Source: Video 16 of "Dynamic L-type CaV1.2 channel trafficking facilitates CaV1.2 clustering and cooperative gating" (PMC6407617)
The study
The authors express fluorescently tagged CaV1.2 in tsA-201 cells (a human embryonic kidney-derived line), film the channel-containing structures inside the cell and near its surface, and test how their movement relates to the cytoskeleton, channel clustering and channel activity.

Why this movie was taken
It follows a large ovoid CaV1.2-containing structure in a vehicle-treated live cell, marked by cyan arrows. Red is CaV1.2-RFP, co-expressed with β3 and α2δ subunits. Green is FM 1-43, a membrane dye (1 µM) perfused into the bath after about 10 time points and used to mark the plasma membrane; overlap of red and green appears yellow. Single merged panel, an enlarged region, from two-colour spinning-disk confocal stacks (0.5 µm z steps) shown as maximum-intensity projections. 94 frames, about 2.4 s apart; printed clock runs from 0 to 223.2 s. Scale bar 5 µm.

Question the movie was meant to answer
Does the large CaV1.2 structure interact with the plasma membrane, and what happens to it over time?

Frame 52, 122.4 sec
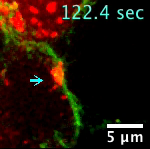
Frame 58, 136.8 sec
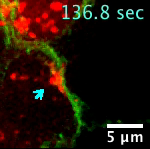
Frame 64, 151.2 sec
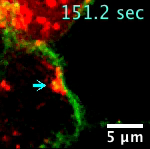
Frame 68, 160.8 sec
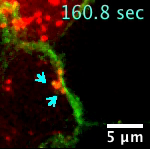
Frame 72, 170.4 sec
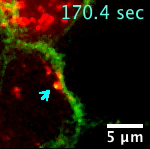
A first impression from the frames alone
A dye-rich domain and a channel-rich domain stay together as a persistent, polarised pair. Frames show an FM 1-43-rich spot at the inner lower corner of the body again and again (about 120, 146, 165-170, 185-197 s). It then leaves with the lower carrier (206-223 s). Through about 213 s the channel-rich part mostly faces the margin and the dye-rich part faces inward or away from the junction. Orientation changes later, but the two stay paired and slightly offset even when the carrier pauses. Established knowledge: FM 1-43 reports membrane that has been exposed at the surface. Inference: one endosome with separate membrane subdomains, or an endosome tethered to a channel vesicle, could explain a pairing that survives several break-ups and a run of about 2 µm. If real, CaV1.2 may be held in an endosomal subdomain, or may travel beside retrieved membrane instead of mixing with it.

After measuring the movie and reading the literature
One channel carrier, dye at one end
In one cell, one fragment of a large calcium-channel structure moved about 2 micrometres as a short bar that carried channel along its length but surface dye at only one end.

What cannot be tested comes first. The movie has no compartment marker and no single z planes, and the images of Fig. S7, which shows this experiment, would not open. The mechanism is therefore undecided. What follows concerns one carrier in one cell.

The authors use FM 1-43, which enters membrane open to the bath, to argue that large CaV1.2 bodies meet the surface, are taken in and break up. The first reader saw a dye-rich part and a channel-rich part travelling together. In 13 of 13 frames (82-94) a dye spot has a red-dominant lobe 0.44-0.76 um away. They share a reversal and a final run (y correlation 0.93) of about 2.1 um.

The offset survives the artefact tests. Colours were taken in sequence, but the offset stays full while the carrier rests in frames 83-85, and velocity explains only 6-14% of it. Misregistration is excluded by 174 neighbouring spot-frames, whose median shift is zero in y and opposite in x. Chance neighbours this red occur in 0-8% of positions per frame.

The added test also changed the description. Red is as strong at the dye spot (174-225) as at the lobe (146-221) in frames 91-94, while the mirror point beyond the lobe is 12-57. Channel fills both ends; only dye is one-sided. Red minus green had overstated the separation: the raw red centroid lies 0.11-0.38 um from the dye and just 0.11 um in the last frame. The idea of a channel domain beside unmixed retrieved membrane is thus not supported.

Other parts also narrow. The spot is at the inner edge in several stretches from frame 51, central in frames 75-79 and unclear in frame 80, so one lasting polarised object is not shown. Orientation drifts to about 104 degrees. Video 7 has one similar body with opposite polarity that later turns all yellow, and 267 spots in Video 2 show no excess of red neighbours (0.22 vs 0.19). It is not a general pattern.

One endosome with more dyed membrane at one end, or a dyed and an undyed carrier docked together, fit about equally. Both kinds are known: endosomal subdomains and vesicles docked during kiss-and-run. Fast dye diffusion in continuous membrane (established knowledge) leans to two membranes; possible display clipping leans back. Fig. 2B averages both colours in one ROI, so it could not reveal this. I score it a new case of a known kind, with modest interest.

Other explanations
(a) Sequential-channel delay (Methods: sequential imaging). For: red trails in the frame 91-93 run. Against: offset at rest and R2 of 0.06-0.14. About 4%.
(b) Fixed registration error. For: a constant vector explains 79% of pair-offset variance. Against: 174 neighbouring spot-frames show no such shift and lean the other way in x. About 2%. Individual spot offsets are scattered (median size 0.24-0.50 um), so an offset of this size in a single frame is not unusual; the persistence is what counts.
(c) Chance overlap in the maximum projection. For: z is lost. Against: 13 of 13 frames with a shared reversal and run. About 4%.
(d) Dye bleed or blur making the dye spot look channel-positive. Against: red at bright membrane is 18-31; mirror point 12-57. About 2%.
(e) The first reader's channel-rich domain beside a channel-poor dye domain. Against: red equal at both ends. Unlikely.

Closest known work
Nearest, opened: PMC6407617 (source): same carriers, dye uptake and break-up. Left as new: in one of its carriers dye stays at one end while channel fills both.
PMC9359993 (opened): FERARI kiss-and-run, vesicles staying docked to sorting endosomes; same kind of docked pair, different cargo, no FM dye.
PMC4786876 (opened): SNX27/FAM21 restricted to subdomains of EEA1 endosomes; same kind of polarised endosome, not CaV1.2.
PMC8197997 (opened; review): CaV1.2 on Rab4, Rab11 and Rab7 endosomes; no within-carrier dye separation in the passages read.
PMC6028553 (search result only): HRS and WASH in adjacent endosomal subdomains.

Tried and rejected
Delay model: rejected. Registration error: rejected by 174 other spot-frames; the static punctum, where clear of the scale bar, mostly agrees (0.16-0.56 px, one dim outlier of 1.2 px). Red spill into the dye spot: rejected in frames 91-94. Separate channel-rich domain: rejected, red equal at both ends. One spot continuous from frame 51: not supported. General pairing: Video 2 negative; the main movie's 24 of 24 against null 0.12 re-counts a few carriers and is not used. Unthresholded centroids for upper carriers were too biased to use. The Video 7 tracker jumped to another spot (59,30) in some frames.

